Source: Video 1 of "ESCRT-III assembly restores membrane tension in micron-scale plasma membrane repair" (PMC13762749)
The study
The authors wound the plasma membrane of the epidermis (hyp7, a large multinucleated syncytium) in living adult C. elegans with a UV laser, a needle or ultrasound, and test what the ESCRT-III machinery does in repair.

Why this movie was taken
It is part of the basic description of small laser wounds. A young adult carries a single-copy transgene, Pvps-32-VPS-32::GFP (green), which reports where the ESCRT-III protein VPS-32 (the worm CHMP4B) is. No membrane marker is shown. A Micropoint UV laser makes one small wound (2–3 µm in the caption, about 1 µm in the text). Single panel, spinning-disk confocal, immobilised worm, 1 frame per min, 65 frames. The clock (HH:mm:ss after wounding) is at lower right and reads 00:59:00 in the last frame; the first frame has no clock and is probably before wounding, though this is not stated. Scale bar 10 µm.

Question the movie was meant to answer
Does the distribution of VPS-32::GFP change after a small membrane wound, and if so where, when and for how long?

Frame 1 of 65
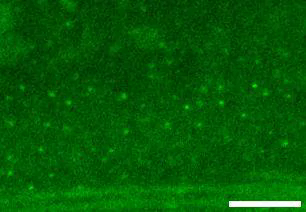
The epidermis filmed here, hyp7, is a thin syncytium whose many nuclei share one cytoplasm beneath the cuticle, so a hole in its plasma membrane exposes a very large shared cell to calcium influx and loss of contents. VPS-32 (CHMP4B) is the main filament-forming ESCRT-III subunit. In other cells it waits in the cytosol as inactive monomers, polymerises on membranes when upstream ESCRT factors nucleate it, and is disassembled by the ATPase VPS-4. These filaments constrict and cut membrane necks from the cytosolic side, as when vesicles bud into multivesicular endosomes, and in cultured cells they also help remove damaged plasma membrane.

In this frame, which has no clock and is probably pre-wound, VPS-32::GFP looks like a resting pool: a diffuse haze through the cytoplasm, plus dozens of scattered submicron puncta. The puncta are probably endosomes carrying assembled VPS-32, though no endosomal marker confirms this. The stronger lengthwise band at one edge may be thicker cytoplasm or a neighbouring tissue. No puncta cluster or ring marks any site, so there is no sign of a local repair response. The laser will test whether a small wound draws VPS-32 to the damaged membrane, and for how long.

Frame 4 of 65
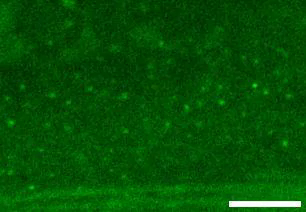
The epidermis is still at rest, and most of its VPS-32 puncta stay put. Over about three minutes the brighter ones can be followed individually, keeping nearly the same positions relative to their neighbours, while fainter ones flicker in and out, probably by drifting through the focal plane or sitting near the noise. Such persistence fits VPS-32 held on slow or tethered compartments, probably endosomes. It doesn't show that the filaments are static, since subunits could exchange within each punctum unseen.

The diffuse pool dims slightly across the field, more like photobleaching than recruitment, because no site gains signal in return. There is still no clock, and counting back at one frame per minute from 00:59:00 puts time zero near frame 6, so this is probably pre-wound baseline. A real wound response should therefore stand out as a new, localised and lasting accumulation.

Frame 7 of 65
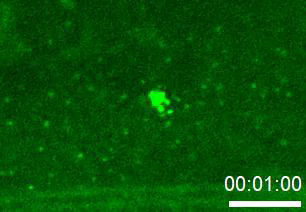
The epidermis has begun responding to the wound, with VPS-32 gathering where the laser broke the membrane. At 00:00:00 no site stands out from the resting puncta; the future wound site is even slightly darker than before, probably because the laser pulse had just bleached it. By 00:01:00 one patch about 3 µm across, near the stated wound size, far outshines the puncta, with smaller bright spots along one side. New synthesis and GFP maturation would take longer than a minute, so the syncytium is probably moving existing VPS-32 there from its large cytosolic pool. Puncta elsewhere mostly persist, so wholesale migration of endosomes is unlikely.

In cultured cells, calcium entering a wound acts through ALG-2 and ALIX to nucleate CHMP4B filaments, which help shed damaged membrane, with CHMP4B puncta present within about 4 minutes (PMC6491720). Earlier worm work also saw VPS-32 recruited to epidermal wounds (PMC7855202), so a similar trigger is plausible here, but it is not shown. The satellites could be separate assembly sites or nearby vesicles. The patch is saturated, so a ring could be hidden. Laser-induced autofluorescence should be brightest straight after the pulse, so the dark site at time zero argues against it as the main signal.

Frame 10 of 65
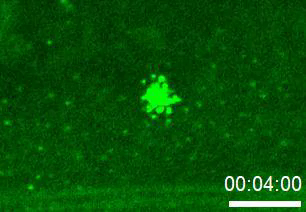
The epidermis is still adding VPS-32 at the wound, and the protein now occupies an area wider than the stated 2–3 µm injury. The spread is fastest between 1 and 2 minutes, when the bright area nearly doubles and puncta appear on all sides of the core, then slows. By 4 minutes the core is nearly 6 µm across, and core and satellites together span about 7 µm. Laser-induced autofluorescence should peak at once and then hold or fade, so this continued growth favours real recruitment.

Most separate satellites are no larger than resting puncta, about 0.6 µm and close to the resolution limit, but roughly three times brighter, so they carry more VPS-32 rather than being visibly bigger; a few bodies abutting the core reach 1–1.3 µm. They are probably vesicles or membrane buds coated by VPS-32, perhaps nearby endosomes or damaged membrane being internalised or shed, but without a membrane marker these can't be told apart. Calcium spreading from the hole could extend assembly beyond the broken edge. Distant puncta do not stream inward, and the haze around the wound is not visibly depleted, which fits supply from a large, freely mixing cytosolic pool. Saturation hides whether the core itself is getting denser.

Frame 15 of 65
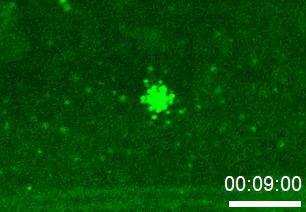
The epidermis stops extending the VPS-32 zone and consolidates it: assembly no longer spreads outward after about 5 minutes, and the accumulation becomes more compact. From 4 to 9 minutes its bright main body shrinks from nearly 6 µm to about 5 µm across. A lateral projection shortens by about 6 minutes, and several of the larger bodies beside the core come to abut or merge with it, giving it a lobed edge. That edge suggests a cluster of VPS-32-coated vesicles or buds rather than one uniform patch, though touching bodies need not have fused.

The cell may be pulling part of the wound margin inward: one large body closes the last half micrometre to the core, although a body on the opposite side does not move at all. Actin rings close epidermal wounds in other C. elegans work (PMC7855202), but actin is not labelled here. Alternatively, VPS-4 could be removing VPS-32 at the periphery, since one outer body fades while smaller ones persist. The saturated core hides whether total VPS-32 is still rising. Its persistence to 9 minutes implies sustained or renewed assembly, and does not by itself show that the membrane has resealed.

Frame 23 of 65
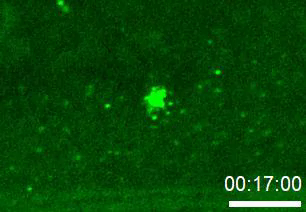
The epidermis is now losing VPS-32 from the edge of the wound patch while keeping a dense core, so disassembly or removal outpaces recruitment at the margin. The patch shrinks from about 4.5 to 3 µm, mostly between 10 and 12 minutes, then holds nearly steady to 17 minutes. The loss is uneven: lobes on one side vanish and expose a small body beside the core, while several outer bodies on another side fade.

The clearest surviving satellite does not move at all between 4 and 17 minutes, which weakens the idea that the whole margin is pulled inward and favours the loss of individual assemblies. VPS-4 probably strips filaments from finished sites, or coated membrane is shed or carried away. Falling calcium after resealing could also reduce new nucleation, but neither is measured here. Bleaching alone would not explain such abrupt, one-sided loss. The remaining core may mark unfinished repair or lingering damaged membrane; saturation still hides its internal changes.

At 17 minutes two bright puncta appear within a single minute, about 7 and 9 µm from the wound on opposite sides. They outshine nearly all resting puncta and are probably endosomes arriving in the focal plane or gaining VPS-32; a link to the wound is only a guess.

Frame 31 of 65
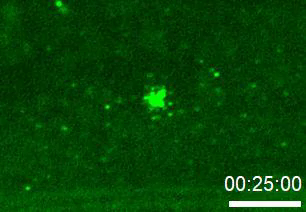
The epidermis has settled into slow turnover at the wound, keeping a core of VPS-32 about 3 µm across from 17 to 25 minutes and trimming only its edge. A dim lobe on one flank fades mostly by 20–21 minutes, and the opposite margin thins until separate arms show, probably as VPS-4 strips filaments or coated membrane leaves.

Two satellites beside the core hold their places throughout, so they are probably tethered. Another body appears nearby at about 20 minutes and is gone by 24, which could be a brief assembly or a passing endosome. The two bright puncta 7 and 9 µm away stay put, and distant puncta still do not converge on the wound.

The core's steadiness could mean continuous exchange of subunits, stalled filaments or VPS-32 trapped on damaged membrane. Exchange has support from the study's companion photobleaching movie of a small wound: the bleached core regains more than half of its displayed signal within about 1.5 minutes and most of it by 10, although the age of that wound is not known to me. Inert autofluorescent material would not recover like that, so it is unlikely to make up most of the core. Saturation hides any slow decline inside it.

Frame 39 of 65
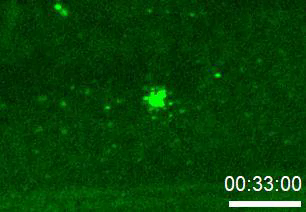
The epidermis keeps its VPS-32 core essentially unchanged from 25 to 33 minutes, still about 3 µm across and with the same lobes, so the wound site has reached a plateau. At least part of this accumulation therefore far outlasts the minutes-long assembly phase. In one line of cultured cells, damaged membrane is typically shed 2–15 minutes after laser injury (PMC6491720). Persistence here could reflect repeated rounds of assembly, which the recovery after photobleaching in the companion movie favours, or VPS-32 kept on damaged membrane that has not been cleared. Neither tells us whether the hole is still open.

Close by, the satellite nearest the core stays in place, while its outer neighbour and an elongated body on the same flank become smaller and dimmer, which fits slow disassembly, bleaching or slight focus drift. Another body a few micrometres away comes and goes, as a mobile endosome might. Farther off, one long-lived punctum fades by about 31 minutes, so dimming is not unique to the wound. The opposite happens about 18 µm away, where the dimmer member of a pair of bodies roughly doubles in brightness by 33 minutes, probably an endosome gaining VPS-32 or coming into focus.

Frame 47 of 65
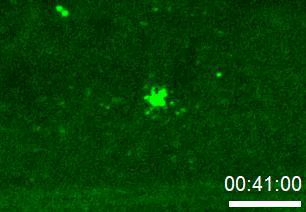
The epidermis holds its VPS-32 core at the same plateau, still about 3 µm across and with the same lobes at 41 minutes, while only small assemblies around it turn over. The gap between two lobes looks slightly clearer, hinting at slow loss from the margin.

The satellite nearest the core stays put, but a body beside it farther out shifts by about 1 µm, mostly between 34 and 36 minutes, and then largely stays there. A third body just off the core fades as another becomes distinct on a neighbouring flank around 40–41 minutes. These are probably tethered or slowly moving vesicles, or VPS-32 leaving one membrane site and assembling at another; single bodies can't be tracked surely at one-minute intervals. Late local activity thus seems to continue, though with no net growth.

A long-lived punctum several micrometres away dims by 41 minutes, and fewer faint puncta remain visible elsewhere, so bleaching or focus drift could explain some losses. The saturated core could be dimming too without showing it.

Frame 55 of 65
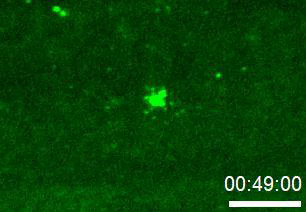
The epidermis is again removing VPS-32 from the edge of the wound core, so the plateau is giving way to slow, piecemeal loss. The bright area shrinks by less than a tenth between 41 and 49 minutes. One of the two lobes flanking the gap dims with some flicker and by 49 minutes has lost about a quarter of its signal, though it is still joined to the core; its neighbour stays saturated, so any loss there would be hidden. Bleaching is a poor explanation, because the haze and an unsaturated punctum 9 µm away keep their brightness over the same minutes. VPS-4 probably stripped filaments from the lobe, or coated membrane was shed or carried away.

The central mass persists at 49 minutes, and saturation still hides changes within it. The nearest satellite and the outer bodies on its flank keep roughly their places but dim, whereas one on the opposite side remains distinct. The bright pair far from the wound keeps its brightness, so a general loss of focus is unlikely. Nothing converges on the wound, and no renewed growth is visible.

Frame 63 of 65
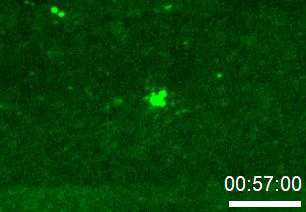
The epidermis still retains a dense VPS-32 core at 57 minutes, while the weaker assemblies around it continue to disappear. The small bodies on one flank, distinct at 49 minutes, are gone or nearly so, and the arm beside them has dimmed, leaving a more compact patch about 2.5 µm across. VPS-4 disassembly or removal of coated membrane remains the likely cause, because the diffuse haze is steady over these minutes, which argues against general bleaching.

The lobe that was thinning beside the gap keeps fading and is now only a faint stub, so its loss is lasting rather than flicker. The neighbouring lobe stays as a short bright knob joined to the core. VPS-32 is therefore being lost assembly by assembly, with some parts of the wound edge far more durable than others.

The elongated pair on the opposite flank stays in place, probably tethered. A punctum far from the wound appears at 53–54 minutes and is nearly gone by 56, as a passing endosome might. VPS-32 retention thus lasts nearly an hour, but whether this reflects ongoing repair or uncleared membrane remains open.

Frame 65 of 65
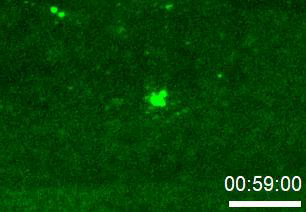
The epidermis does not visibly change its wound response in these last two minutes. The VPS-32 core, still about 2.5 µm across, keeps its bright knob at 59 minutes. One short lobe beside it looks dimmer, and the elongated pair nearby weakens slightly at 58 minutes and returns, both within the flicker seen before.

Over the whole movie, VPS-32 moves from a diffuse pool with scattered puncta to a patch at the wound within about a minute. The patch widens until 4–5 minutes, loses nearly half its bright area by 12, and then shrinks slowly from its margin to about a third of the peak. Rapid assembly followed by partial VPS-4 disassembly or removal of coated membrane would explain this, but neither is shown.

The core outlasts the recording, so its lifetime is at least 59 minutes. It could be sustained by repeated assembly or be VPS-32 kept on damaged membrane. In the study's companion movies of small wounds, a photobleached core regains most of its signal within about 10 minutes, and a membrane marker collects at the same spot within a few minutes of wounding, so exchange of VPS-32 on a membrane-rich body is the better guess and autofluorescent scar a poor one. Knowing when the hole sealed would need a calcium or dye-entry reporter.

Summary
The hyp7 epidermis is a syncytium, so a membrane hole threatens one very large shared cytoplasm. Before wounding (probably), VPS-32 lies in a diffuse cytoplasmic pool and scattered puncta, probably endosomes. At time zero the wound site is slightly darker than before, probably bleached by the laser. By 1 minute the epidermis gathers VPS-32 there, too fast for new synthesis, so existing protein is probably recruited. Calcium entry is a likely trigger but is not shown. By 4 minutes, a dense core nearly 6 µm across and small bright satellites together span about 7 µm, wider than the stated wound. The accumulation then compacts, and by 12 minutes the core is about 3 µm across. Individual lobes and satellites fade or merge with the core while the clearest survivor keeps its place, which favours local disassembly, perhaps by VPS-4, or removal of coated membrane over contraction of the whole margin. The core erodes slowly to 25 minutes, is nearly steady to 41, then erodes again, one lobe fading for good. A core about 2.5 µm across remains at 59 minutes.

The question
Yes, VPS-32::GFP redistributes after the wound. It concentrates at one site in the epidermis, absent in frames 1–6, obvious in frame 7 (1 minute) and largest in frames 10–11 (4–5 minutes). Its bright area falls by nearly half by frame 18 (12 minutes), and about a third of the peak persists through frame 65 (59 minutes). The movie answers where and when clearly, to within a minute. It answers how long only partly: retention lasts at least 59 minutes, but the end is not recorded. In a companion movie of another small wound, a smaller core is still present at 2 hours. Saturation hides the true peak and any slow decline. Autofluorescence is unlikely to dominate, since the site is dark at time zero and a bleached core recovers in another companion movie. One wound without a membrane marker cannot show resealing or that VPS-32 is needed for it.

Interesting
First, VPS-32 bodies surround the core by 4 minutes. Most are no larger than resting puncta (about 0.6 µm, near the resolution limit) but about three times brighter. They could be endosomes loaded with VPS-32, or membrane being internalised or shed. I am confident they form, but unsure what they are. Imaging with endosome markers, then correlative electron microscopy, would tell.

Second, the wound has two VPS-32 populations: a margin mostly lost by 12 minutes and a core lasting nearly an hour. In the companion photobleaching movie the core regains most of its signal within about 10 minutes, so its VPS-32 is probably exchanged rather than trapped. I am moderately sure, since that is one other wound of unknown age. Bleaching at set times after wounding, and VPS-4 inhibition, would test it.

Third, bright bodies appear away from the wound while most puncta fade. Two arise within one minute at 17 minutes, about 7 and 9 µm away, and one stays to the end. About 18 µm away, a pair drifts in from the edge of the field and its dimmer member brightens between 25 and 36 minutes. Bleaching cannot explain the gains; endosome growth, clustering or movement into focus could. The number of puncta does not rise overall, so a link to the wound is speculative. Z-stacks with endosome markers in wounded and unwounded worms would test it.

